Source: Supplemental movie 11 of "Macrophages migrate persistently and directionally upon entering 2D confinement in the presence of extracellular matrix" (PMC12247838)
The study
The authors let mouse bone marrow-derived macrophages crawl from a well punched in a 1% agarose gel into the confined space between gel and glass, with or without a gradient of surface-bound fibronectin, and test what the Arp2/3 complex (the nucleator of branched actin) does in this setting.

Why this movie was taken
It is a close-up of the cell edge in a macrophage without working Arp2/3 complex. The cell is Arpc2−/− (Arpc2 subunit deleted with tamoxifen), under agarose on a fibronectin gradient made from a 250 µg/mL source. The movie is a single greyscale panel of transmitted light (DIC, 40x objective according to the methods), with no fluorescent marker. Parts of other cells are visible at the frame edges. One image every 10 s; the methods give 10 min of imaging. No clock is printed. Scale bar 20 µm. The direction of the gradient in the frame is not stated.

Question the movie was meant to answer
What kind of protrusions, if any, does a confined macrophage make without the Arp2/3 complex, and how do they change over time?

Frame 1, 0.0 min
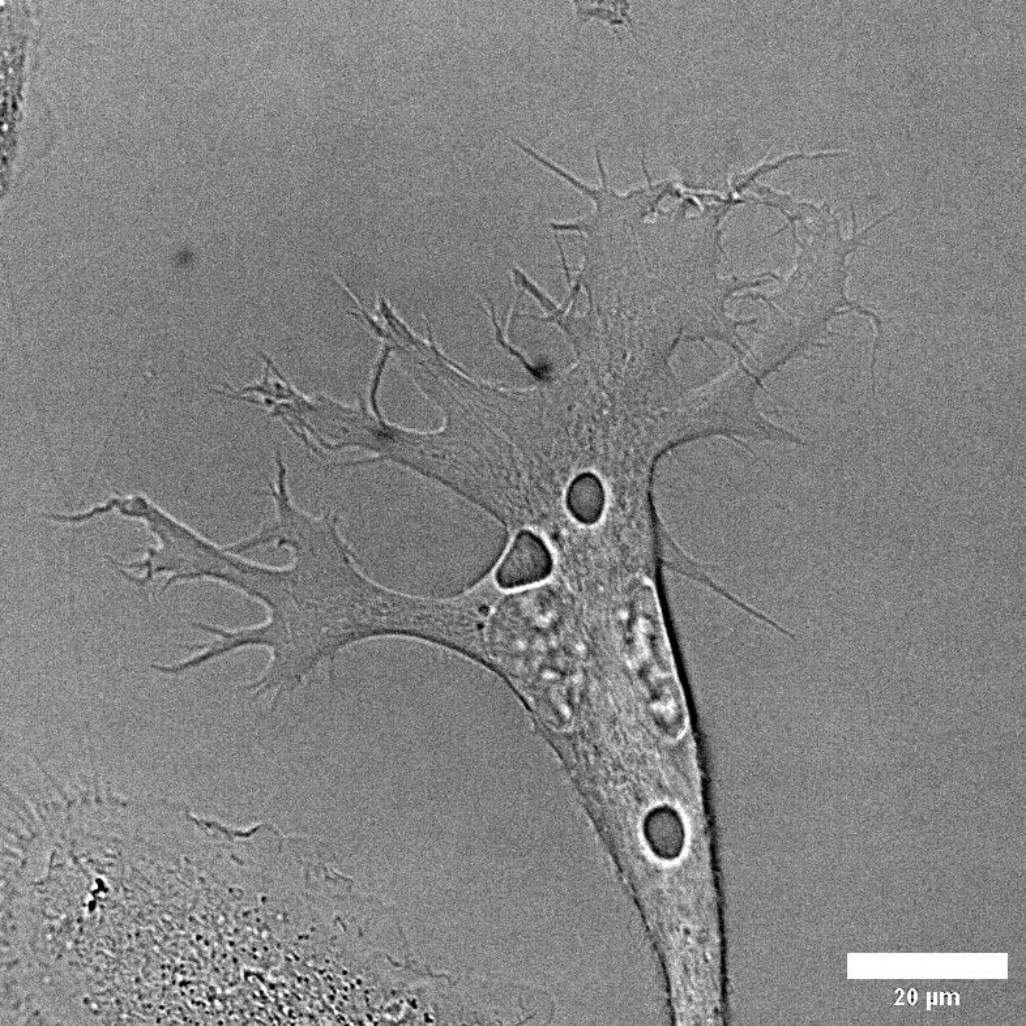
This is a mouse macrophage squeezed between agarose and fibronectin-coated glass. Macrophages normally spread and crawl behind lamellipodia, thin sheets pushed out by Arp2/3-branched actin, while integrins grip the fibronectin and myosin II pulls the body along. With Arpc2 deleted, that network should be missing, leaving unbranched filaments from nucleators such as formins. The movie asks what such an edge can still build, and whether it lasts.

At the start, this cell is far from protrusion-free. A narrow trunk opens into several arms reaching tens of micrometres, each splitting again and ending in spikes that look like filopodia, some over 10 µm long. The cell still spreads thin cytoplasm between them, so flat membrane alone does not imply a lamellipodium. Smooth, inward-curving edges between arms suggest contractile tension between adhered tips, though retraction between anchored points could leave the same shape. Some fine processes may therefore be retraction fibres; only motion will tell.

The trunk holds two mottled oval bodies, probably nuclei, suggesting a binucleate cell, and three smooth, sharply rimmed inclusions, probably large vacuoles, though openings through the cell are possible. The asymmetric shape suggests polarity toward the arms, but one frame cannot show migration or its relation to the fibronectin gradient.

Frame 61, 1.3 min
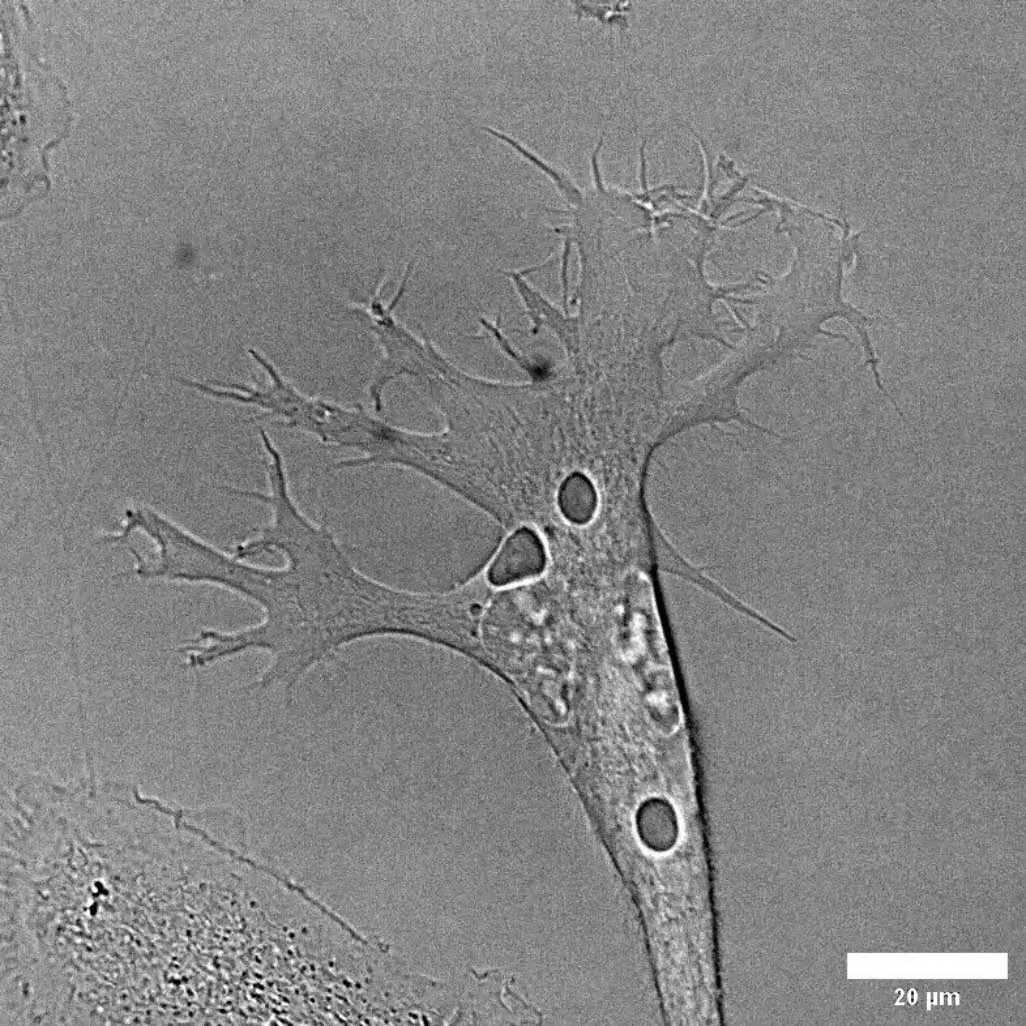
The macrophage keeps remodelling its arms by extending, swinging, folding and withdrawing individual spikes, while the arms themselves hardly shift. The middle arm lengthens its tip by about 4 µm, and new spikes stand up along the distal front. Meanwhile the lowest arm's long tip process draws back about 4 µm in 30 s, then folds over within 10 s; that arm's lower branch and a process at the distal front also kink, and a strand bridging two arms lets go at one end. New growth shows that many spikes are active filopodia-like protrusions, probably formin- or Ena/VASP-driven bundles, rather than only retraction fibres, while the sudden folding suggests that some are poorly anchored along their length. The straight process beside the trunk barely moves, so it may still be an anchored fibre.

The thin cytoplasm between arms does not advance as a broad sheet. Nuclei and inclusions shift together by only about 1 µm, so tip activity is not yet producing much net movement.

The neighbouring cells, in contrast, show broad, flat margins, one with a ruffle-like ridge that lengthens along its edge to about 40 µm, next to a fringe of fine spikes. Their genotype is not given; cells that escaped deletion are one possibility.

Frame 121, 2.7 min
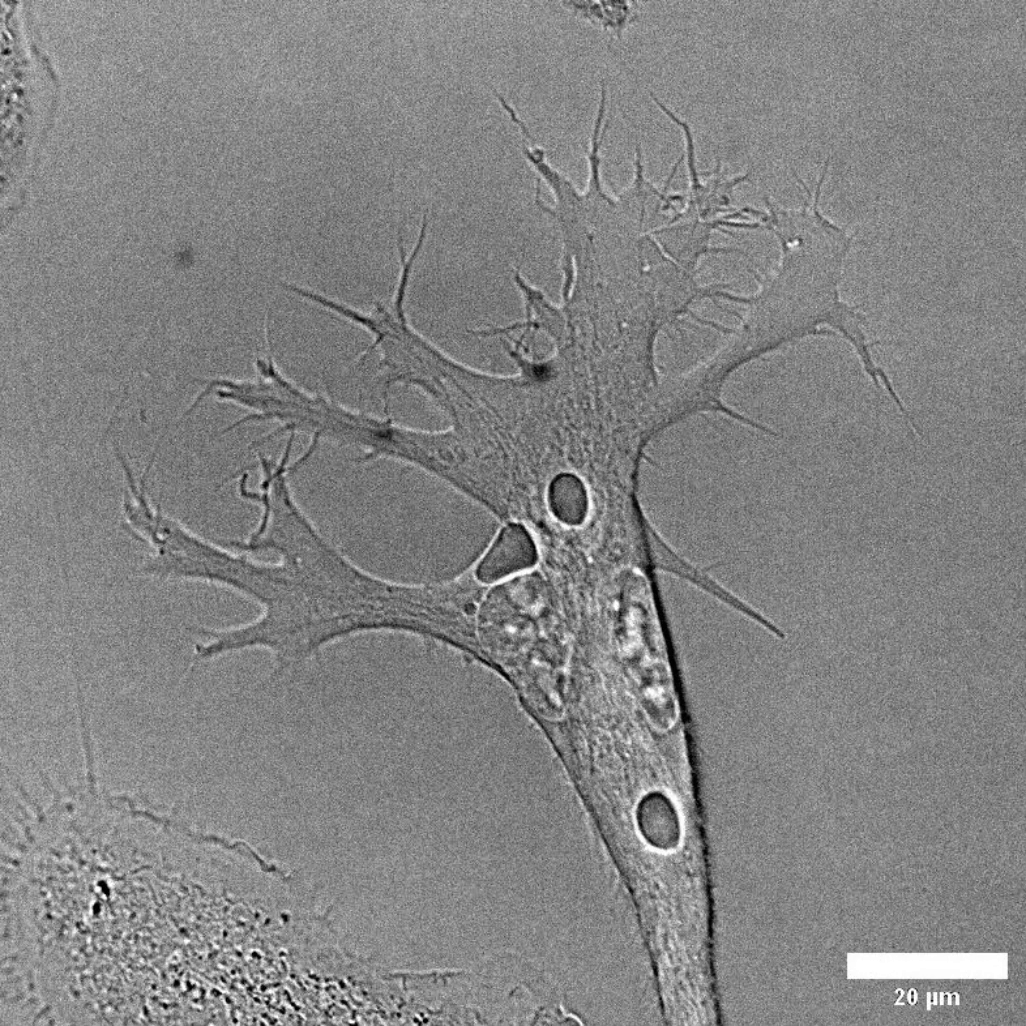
The macrophage now renews its spikes quickly, while the sheet they grow from stays put. One arm sends out two processes more than 10 µm long in about a minute, and spikes on the distal front lengthen by roughly 5 µm; this speed fits active filament assembly, probably by formins or Ena/VASP. The cytoplasm at their bases does not advance with them.

Other spikes fail to hold: the longest at the distal front bends sharply, then straightens, and one on the lowest arm kinks into a hook. Weak adhesion combined with compression or rearward pull could explain this. Between the two distal arms the thin web recedes, and the bridge that separated two enclosed gaps breaks into fine strands, probably retraction fibres, so the gaps join into one. Nuclei and trunk again shift by only about 1 µm.

The neighbour's ruffle-like ridge shortens while its margin keeps its fringe of fine spikes. Such spikes occur in cells with and without Arp2/3, so they do not settle its genotype.

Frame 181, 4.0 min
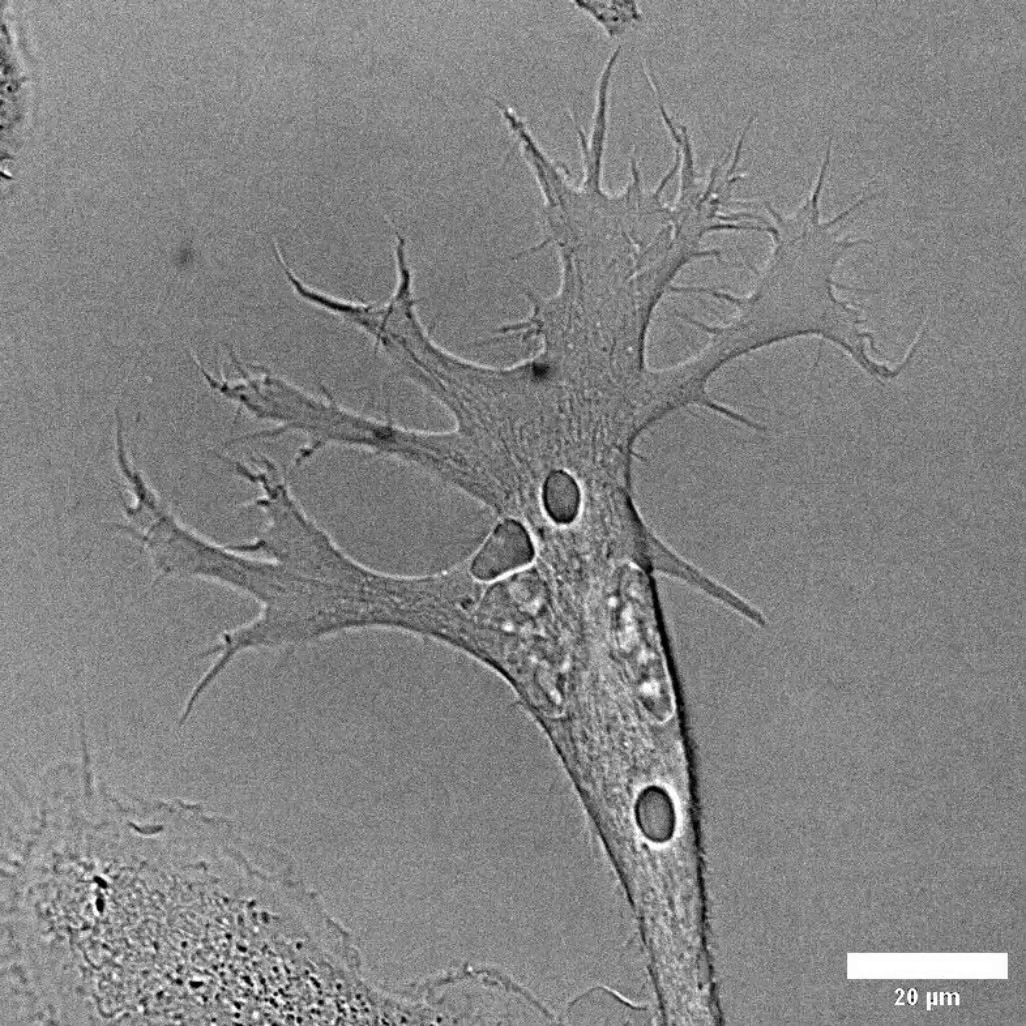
The macrophage keeps trading one spike for another and gains almost no spread area. The lowest arm pushes out a straight process about 9-10 µm long, growing from a stubby tip mostly within the first minute, and the tallest spike on the distal front gains about 5 µm. Both fit continued assembly of unbranched actin bundles.

Other processes fail. The outermost arm's tip swings outward, then kinks back on itself, and the hooked spikes on the lowest arm collapse. That arm's neighbours lose side branches, and the outermost arm's margin hollows inward between its spikes, probably because tension draws in membrane that no branched network is pushing out.

The straight process beside the trunk shortens by about 3 µm, so it is not the firmly anchored fibre suggested earlier; its tip is probably slipping or retracting. Nuclei and inclusions creep by less than 1 µm, consistent with slow pulling.

A neighbour beside the trunk raises a smooth-rimmed thin dome by roughly 5 µm in about half a minute, and its rim then crumples. This could be an Arp2/3-built sheet, but it could also be a flattened bleb: Arp2/3 inhibition raises blebbing in epithelial cells (PMC4072770), and this study also films blebbing Arpc2−/− macrophages. The dome therefore does not reveal the neighbour's genotype.

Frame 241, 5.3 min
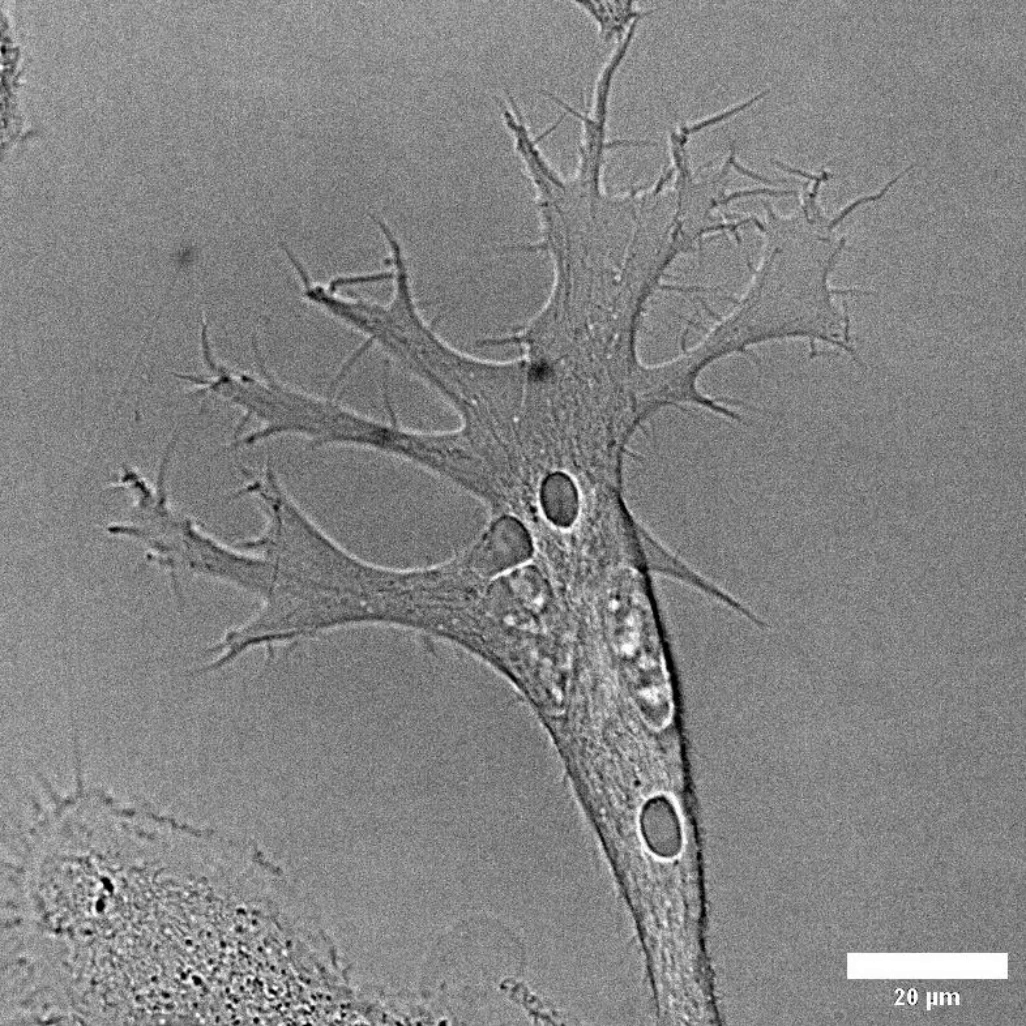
The macrophage's bare spikes now grow and fail within a minute or so, turning over without adding a sheet. The lowest arm's straight process folds against its base within half a minute and shrinks to a stub. The same arm's upper spike holds until nearly 5 min, then collapses abruptly. The upper arm's long tip hinges back toward its sibling, and a fresh spike rises from the kink. Slender bundles without a supporting branched network probably buckle under confinement or rearward pull where adhesion is weak.

Assembly continues: thin spikes sprout along the middle arm's sides, the outermost arm extends one to about 12 µm, and the tallest distal spike gains about 4 µm and reaches a neighbouring cell by about 4.8 min. It thickens and keeps spanning the gap, so contact may be stabilising it.

The rear inclusion slips back about 1.4 µm and the right nucleus about 0.6 µm, while the left nucleus still edges toward the arms. The contents of the trunk are therefore not moving as one body, and there is no net advance.

The smooth-rimmed dome beside the trunk crumples and withdraws, and then a new one swells by about 6 µm within 40 s. Repeated rounded swelling and crumpling fits blebbing at least as well as a lamellipodium, so the neighbour's Arp2/3 status remains unknown.

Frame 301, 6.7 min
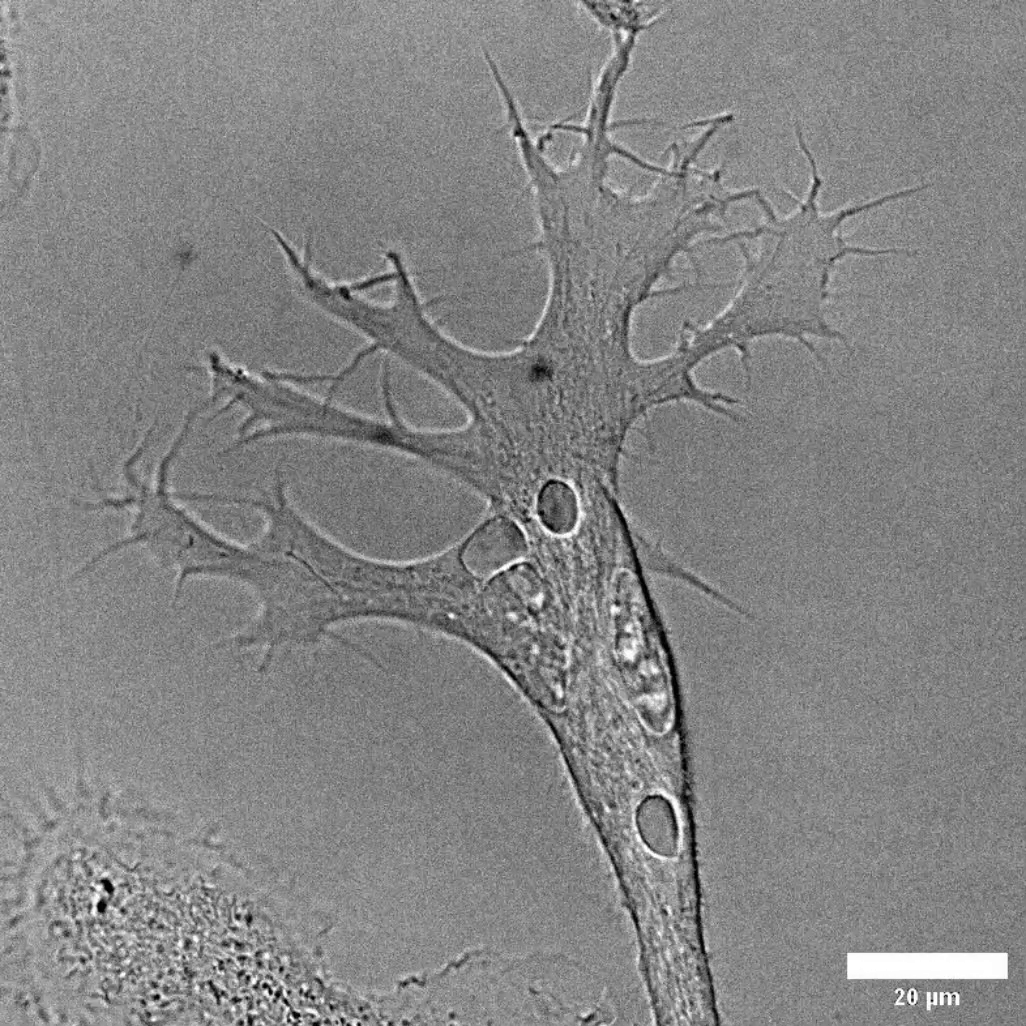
The macrophage is still swapping spikes, and still without net movement: the nuclei stay within about 1 µm. The distal front's blunt spike becomes a tapered one roughly 8 µm longer, and the outermost arm now carries three straight spikes of about 9-12 µm, while its side margin draws inward. The middle arm's spikes rise, then fold down, leaving a bare, stubby tip. A spike from the lowest arm lengthens to about 13 µm across the gap and reaches the middle arm by 6.7 min, so one arm now seems to touch another of the same cell.

Rearward pull gains some support: a slender process folded across the lowest arm is carried about 5 µm toward the trunk, probably by retrograde actin flow or myosin-driven retraction. That arm's lower branch shortens too, yet its outer tip widens slightly into a web between spikes. This qualifies the earlier reading of no sheet, although membrane draped between bundles could explain it.

The inclusion beside the left nucleus widens toward the lowest arm, as a deformable vacuole might, though an opening is not excluded. The neighbour beside the trunk keeps its rounded dome until about 6 min, then shows a ragged-edged thin sheet; its Arp2/3 status remains unresolved.

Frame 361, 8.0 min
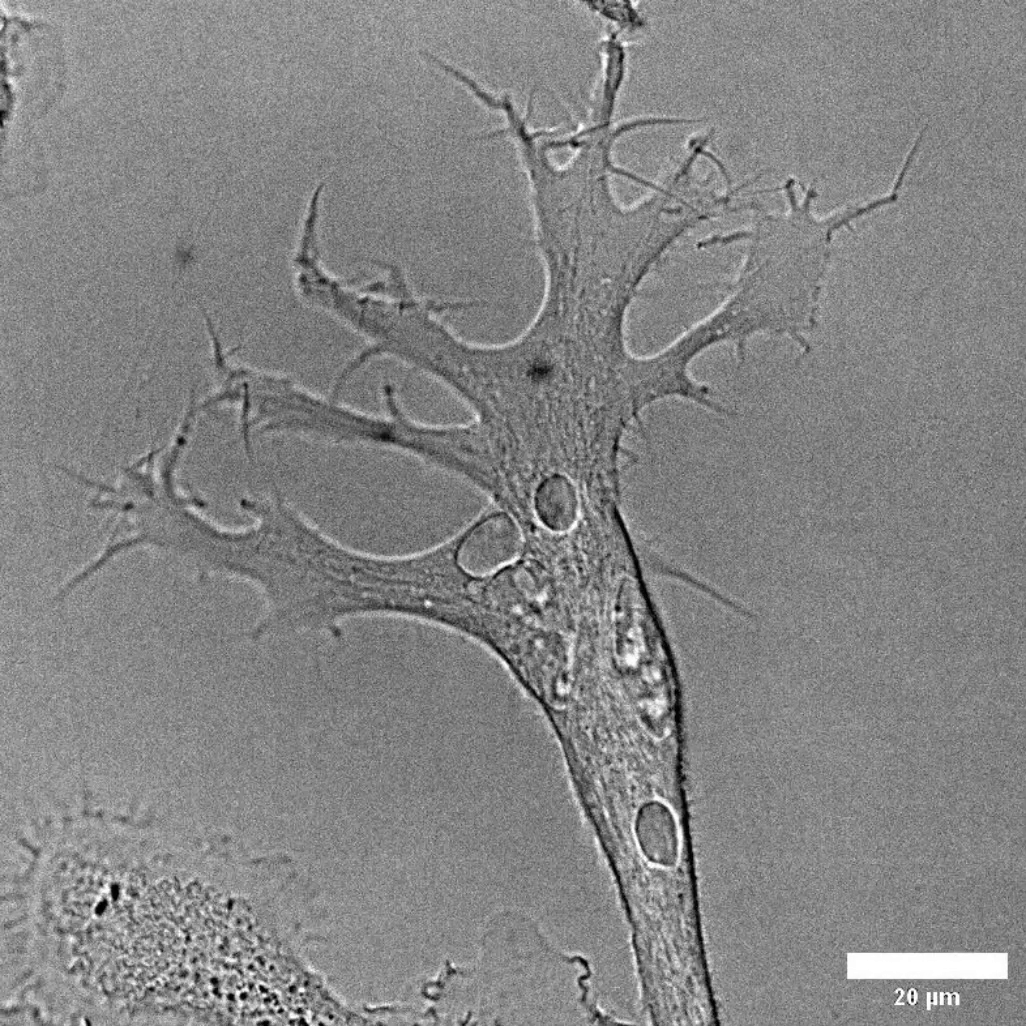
The macrophage now loses spikes in clusters while its longest ones keep growing. The outermost arm drops two of its three straight spikes, one folding to a stub, yet the third extends to about 16 µm before its outer part suddenly hinges upright. The tapered spike on the distal front also bends sharply outward, although its contour is about 4-5 µm longer. Kinking therefore does not necessarily end growth: the segments beyond the bends stay straight, suggesting stiff bundles that yield locally, probably where adhesion or compression is uneven. The spikes that touch something persist: one still joins the lowest arm to the middle arm, and another still spans to the neighbour.

The lowest arm's underside is nearly stripped; one process of about 8 µm shrinks to a dark-tipped stub by 7.6 min. A strand bridging the arm's outer tip opens, and the web there does not go on advancing, so its earlier widening was not a sustained sheet. The nuclei hardly move.

In contrast, the neighbour beside the trunk advances a smooth-rimmed thin lobe by roughly 5 µm, flanked by crumpled folds. It could be a sheet that needs Arp2/3 or another flattened bleb; transmitted light alone cannot tell.

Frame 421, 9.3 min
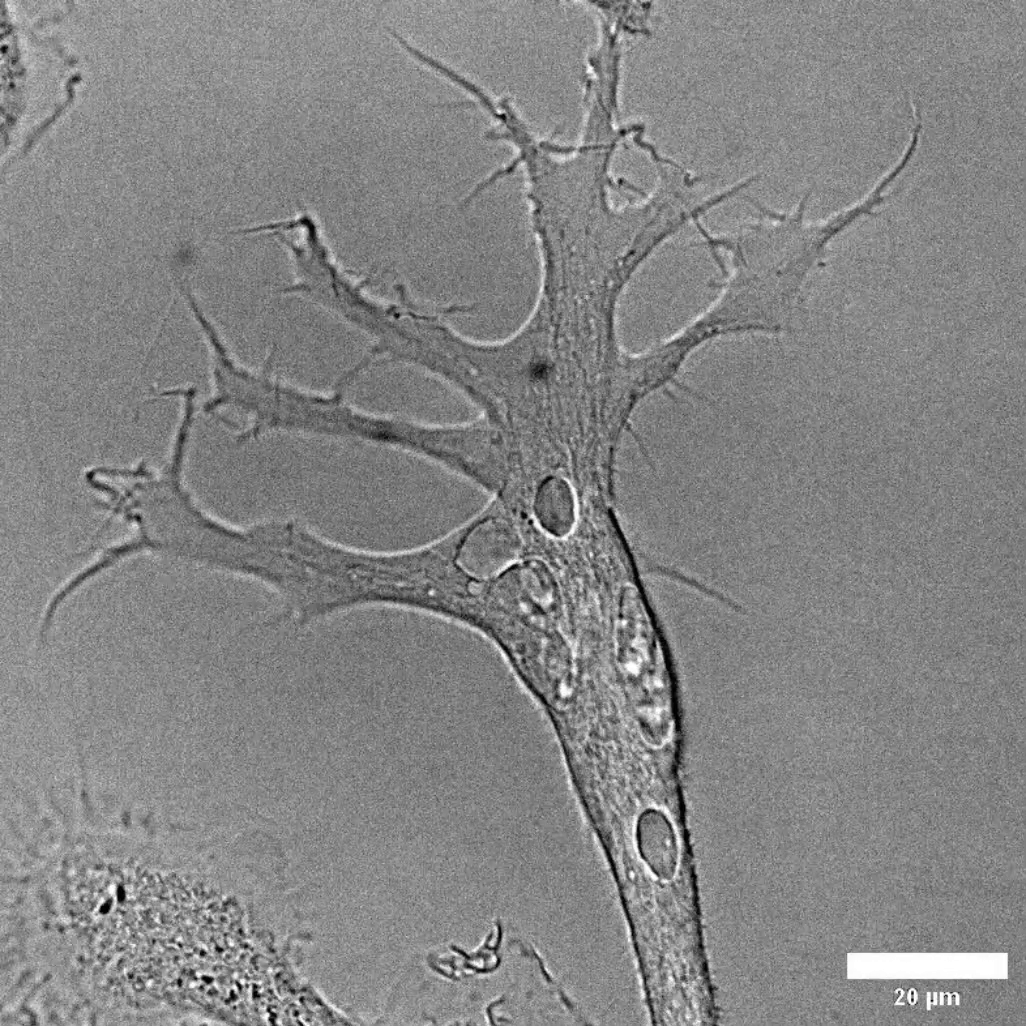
The macrophage still concentrates growth in a few long spikes and gives up the cytoplasm around them. The lowest arm's outer process, the middle arm's tip and the distal front's tapered spike each lengthen by roughly 4-5 µm, fitting ongoing assembly of unbranched bundles. The outermost arm's spike also lengthens while its sharp kink relaxes into a gentle curve, so a bend can be reversible and need not mean a broken bundle.

Other spikes collapse late and quickly: the upper arm's upright spike stands until about 8.9 min, then folds sideways within half a minute, and the lowest arm's distal spikes crumple into a looped tangle. The spike joining the lowest and middle arms lets go at about 9 min after roughly two minutes of contact, yet stays upright, so it does not depend on that contact for support. The outermost arm narrows as its side margin draws in, probably under tension that no sustained sheet counters. One nucleus slips back about 1 µm and the other hardly moves, so nine minutes of turnover have produced no clear advance.

The neighbour beside the trunk does not extend its thin lobe further; its flanks fold and crumple again, so its Arp2/3 status stays open.

